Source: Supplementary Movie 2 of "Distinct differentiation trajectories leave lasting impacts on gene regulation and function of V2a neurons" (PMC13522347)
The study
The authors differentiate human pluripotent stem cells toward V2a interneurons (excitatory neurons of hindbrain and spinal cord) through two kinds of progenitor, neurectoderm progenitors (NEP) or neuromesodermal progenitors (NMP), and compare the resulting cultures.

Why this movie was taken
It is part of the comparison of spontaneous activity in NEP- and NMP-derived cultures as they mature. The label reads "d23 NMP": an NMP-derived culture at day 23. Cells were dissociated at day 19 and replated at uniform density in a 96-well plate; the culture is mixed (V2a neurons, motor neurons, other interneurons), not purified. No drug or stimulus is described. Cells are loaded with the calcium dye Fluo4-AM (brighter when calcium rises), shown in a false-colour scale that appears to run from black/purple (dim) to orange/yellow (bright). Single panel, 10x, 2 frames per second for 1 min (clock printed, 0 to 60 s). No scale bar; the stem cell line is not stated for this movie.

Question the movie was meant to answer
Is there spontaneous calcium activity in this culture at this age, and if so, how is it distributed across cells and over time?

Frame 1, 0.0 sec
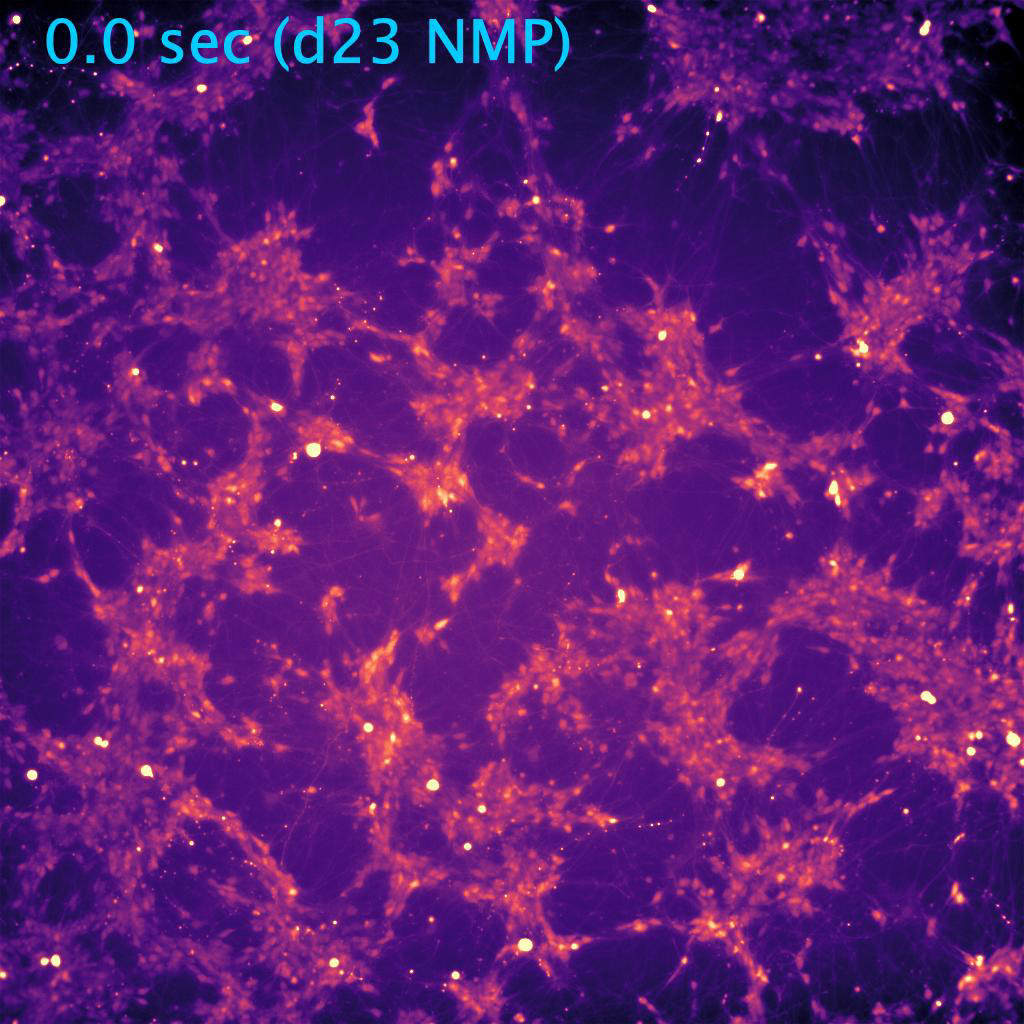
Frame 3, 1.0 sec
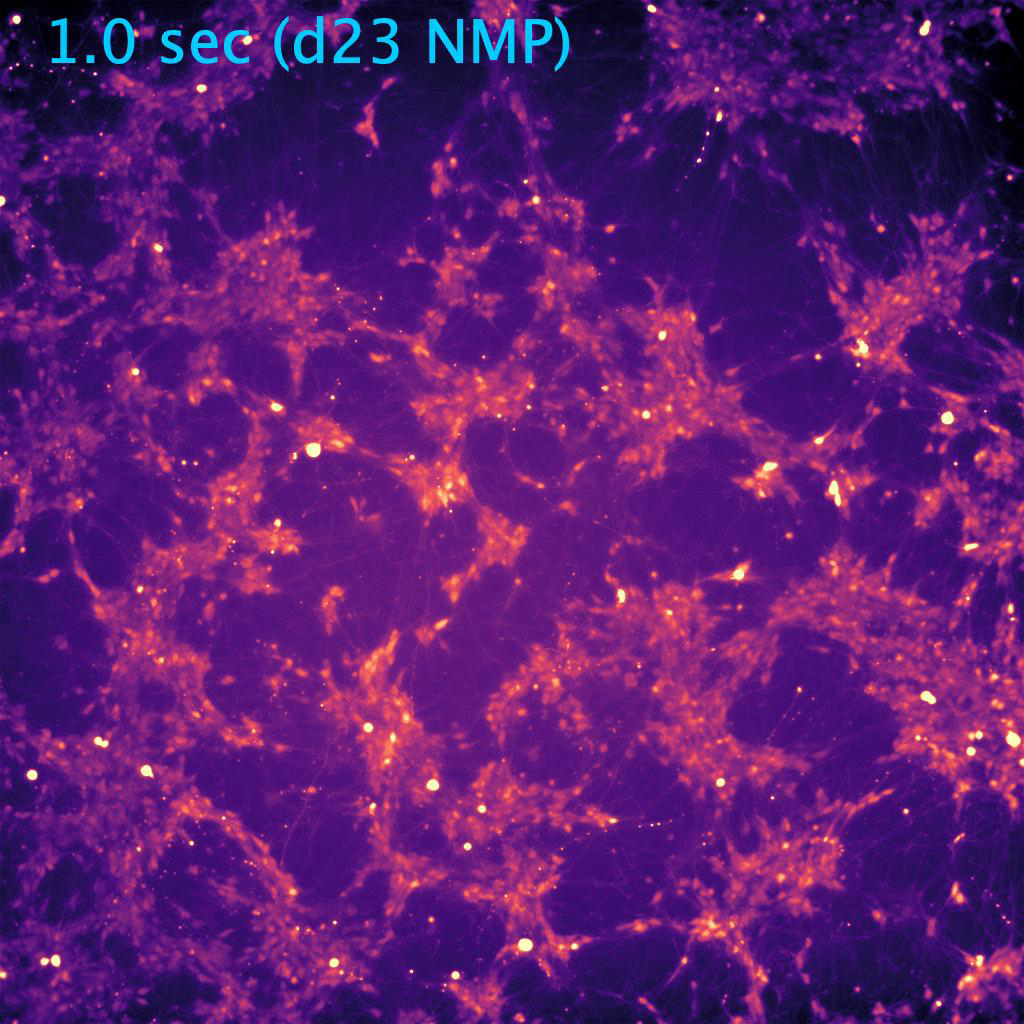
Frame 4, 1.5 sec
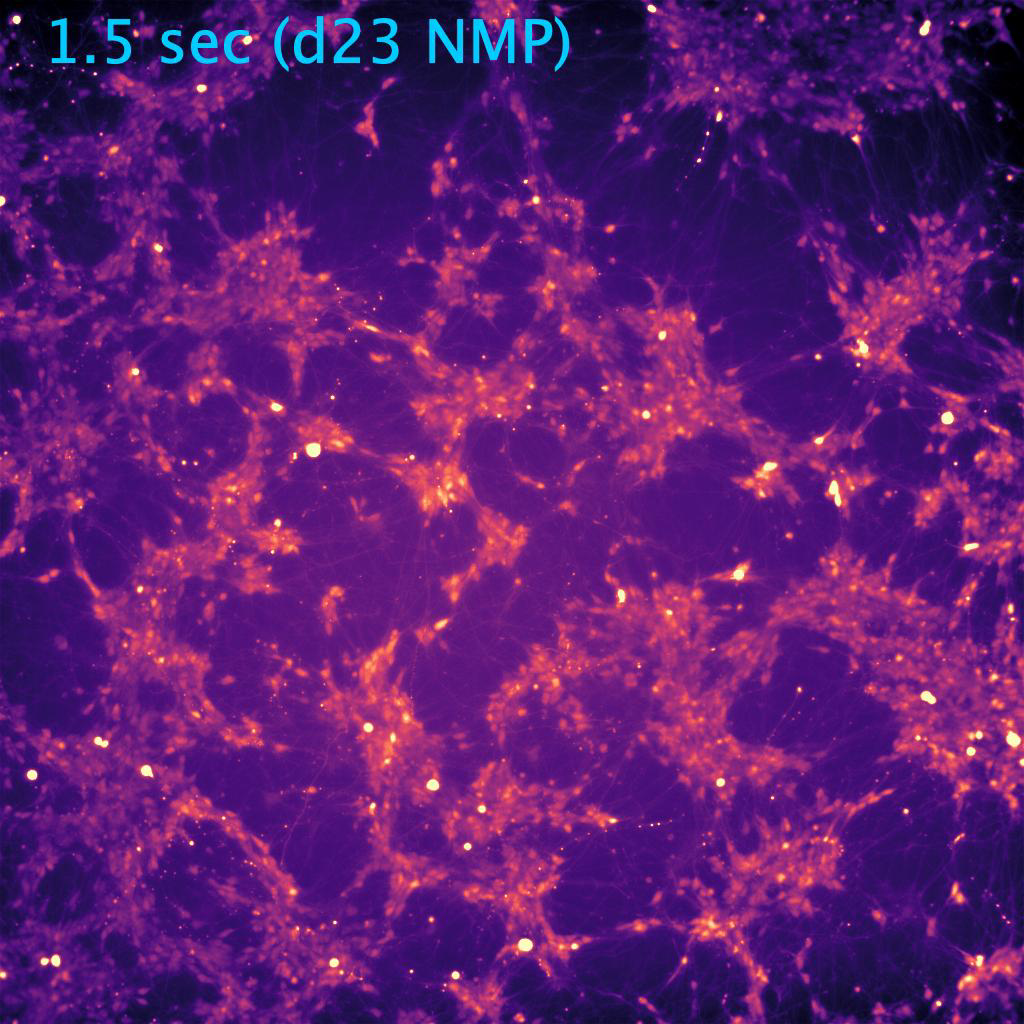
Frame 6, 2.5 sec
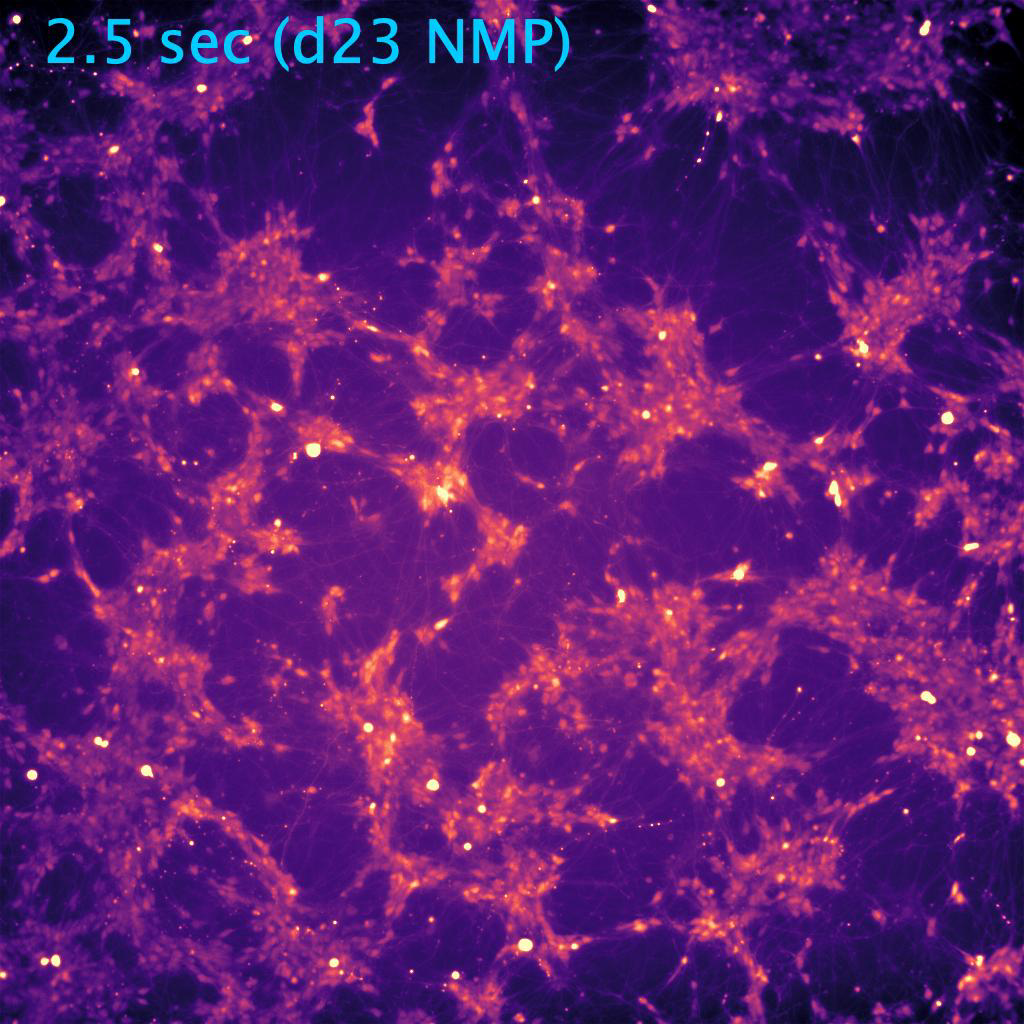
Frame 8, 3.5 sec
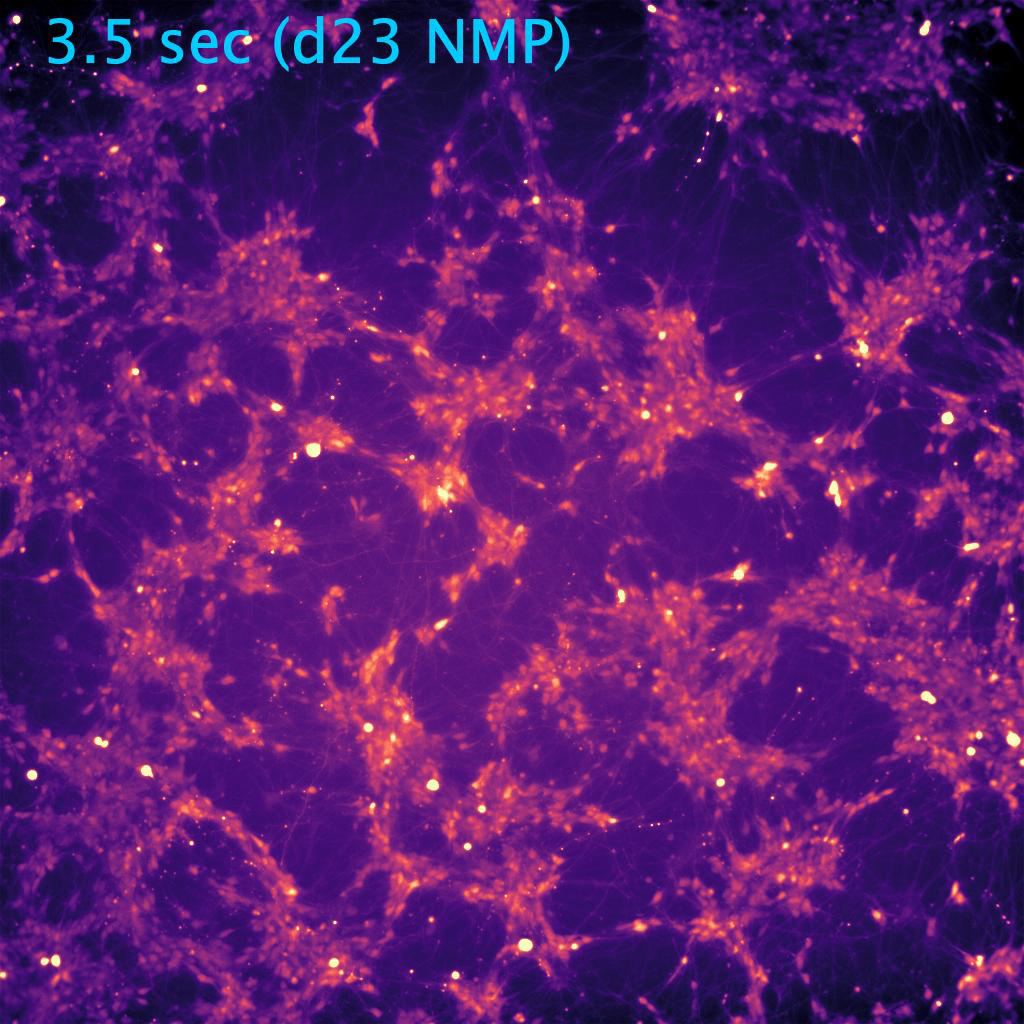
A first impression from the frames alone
At d23 the culture already has a fast, weak, loosely coordinated rhythm whose leading region changes. Seen: weak rises (about 5 to 10% of displayed signal in my notes) recur about 14 times in the minute at 3 to 6.5 s intervals. They appear as faint repeated bands in the upper cluster of the kymograph, without matching bands in the gap. The first event starts at the right margin and reaches the lower-left cluster about 2.5 s later. Others start centrally or in the upper left, and from about 25 s some clusters skip events. Known: clustered neuronal cultures can ignite module by module in varying order. Inference: clusters behave as weakly coupled excitable modules without one fixed pacemaker. An alternative is that part of the weak rise is out-of-focus light from a neurite mat and not somatic firing. A count of large single-cell transients would miss this layer and could score the culture as unsynchronised.

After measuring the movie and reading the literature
Weak shared calcium pulses start in changing places
In one well of young human spinal-type neurons, weak calcium pulses crossed most of the culture about 14 times in a minute, starting in different places and sometimes missing one corner, so the culture is loosely rather than fully synchronised.

The first reader saw a weak, fast, loosely coordinated rhythm whose leading region changes. That survives with narrower counts; a stronger claim I made at first does not.

What did not hold comes first. I proposed that patches keep different rhythms. A simulation with one shared rhythm plus smooth noise gave equally spread periods in 43% of runs, and when lag was allowed every region followed the rest of the field beyond shifted traces. The reader's statement that gaps are free of the signal also fails: gaps carry about 30% of it. And only 7 of 14 events have a leader that 2 Hz imaging can resolve.

What is seen: cell areas brighten 14 times in 60 s, by 2-5% on average. Mean correlation among 140 blocks is 0.43, against at most 0.01 in shifted traces. Onsets are spatially ordered in all 14 events and spread over 1.3-3.4 s. In the seven resolved events, each of five regions leads at least once, so no fixed pacemaker is visible within this field. The lower left misses 5 of 14 events defined in the rest of the field and otherwise trails by about a second; the upper right misses 3, the other regions none. Distant patches lose correlation during the minute, 0.35 to 0.10, while adjacent ones barely change, which noise alone would not give.

Lamp flicker is ruled out by regional timing. Much of the signal is shared with the surround of each soma, yet 48% of 1,409 candidate somata follow their region after local subtraction; 52% do not.

None of the three other movies shows this. Day-23 NEP has two field-wide waves and no blocks with repeated small events between them, and day-43 NMP has five field-wide bursts. With one movie per condition this contrast may be well-to-well variation.

A count would depend on threshold: 14 field events at 2%, one at 5%; this is my calculation, not the authors' method. The paper describes bursts that are simultaneous or rapidly propagating, and more activity per region in day-23 NMP. Fig. 4 could not be opened, so I cannot say whether this well was scored.

Changing firing order with non-participating clusters is known in clustered cultures, and segmentation by inhibitory neurons in mouse spinal networks. Why recruitment fails here, by weak connections, inhibition or light exposure, is untested. This is a new case of a known kind, from one well.

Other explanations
1) Separate regional oscillators with their own periods. My first reading; now reduced. For: dominant periods near 6.1 s in 19 of 21 lower-left blocks, 4.1 in 31 of 31 upper-left, 3.4 in 20 of 32 lower-centre, 5.1 in 14 of 17 upper-right, 3.5 in 9 of 15 upper-centre. Against: a common rhythm plus smooth noise of the same residual variance gives as wide a spread in 43% of simulations; four of five regions share 4.5-4.7 s in the first half; 9 of 10 lower-left peaks lie within 1.5 s of an outside event. Skipped and extra beats can give these periods. 0.15.
2) Lamp flicker, focus or frame artefact. For: gaps rise too. Against: some regions rise while others fall, and onsets are ordered. 0.02.
3) Out-of-focus light or neurite mat carries the layer. For: annulus slope 0.60 against soma core 1.01; fine-scale match of change maps to structure is weak (0.12-0.25, controls 0.08-0.12). Against: 48% of somata follow after subtraction. Likely dilutes the signal; as sole source 0.15.
4) Imaging light aligns the culture at the start, then coherence relaxes. For: event 1 is large, d43 NMP also peaks at 2.5 s, far coherence falls. Against: no such start in the other movies is clear; no dark baseline. Additive, 0.2.
5) Glial or gap-junction waves. No blocker data; the short interval fits neurons better (inference). 0.1.

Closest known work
PMC4154651 (Teller 2014; passages opened): nearest. Clustered cultures fire cluster by cluster, sequences differ between bursts, some clusters stay out. Same: variable order, non-participants. Differs: separated aggregates, not human spinal-type cells.
PMC5308898 (Sternfeld 2017; passages opened): mouse motor neuron networks with V1 inhibitory neurons split into sub-regions bursting independently; blocking inhibition restores synchrony. Same: spinal-type mix, calcium dye, partial synchrony. Differs: mouse, defined mixes, astrocytes.
PMC3010988 (passages opened): two coupled clusters show delayed mutual events.
PMC6783273 (passages opened): clustering promotes local burst initiation and reduces recruitment.
PMC6811747 (passages opened): mouse Chx10 neurons synchronise culture-wide; motor neurons alone mostly do not.
PMC7198714: abstract only.
Left as new: only the setting, one human NMP-derived mixed culture at day 23, with counts of changing origin and regional skips.

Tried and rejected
Distinct regional rhythms as the headline: withdrawn after checks. The earlier result that the lower left is unlocked (p 0.36 and 0.19) used zero-lag peak matching; with lag allowed it follows the rest. Inferno and plasma maps fit poorly. A check gave no output. Event size against preceding interval: no relation in 3 of 3 regions. Fine-scale change maps: weak, not used. Saturated bright bodies are flat but clipped, so no lamp control. Peak counts change at the widest detrending in 3 of 5 regions. Fixed pacemaker in the field: not seen.

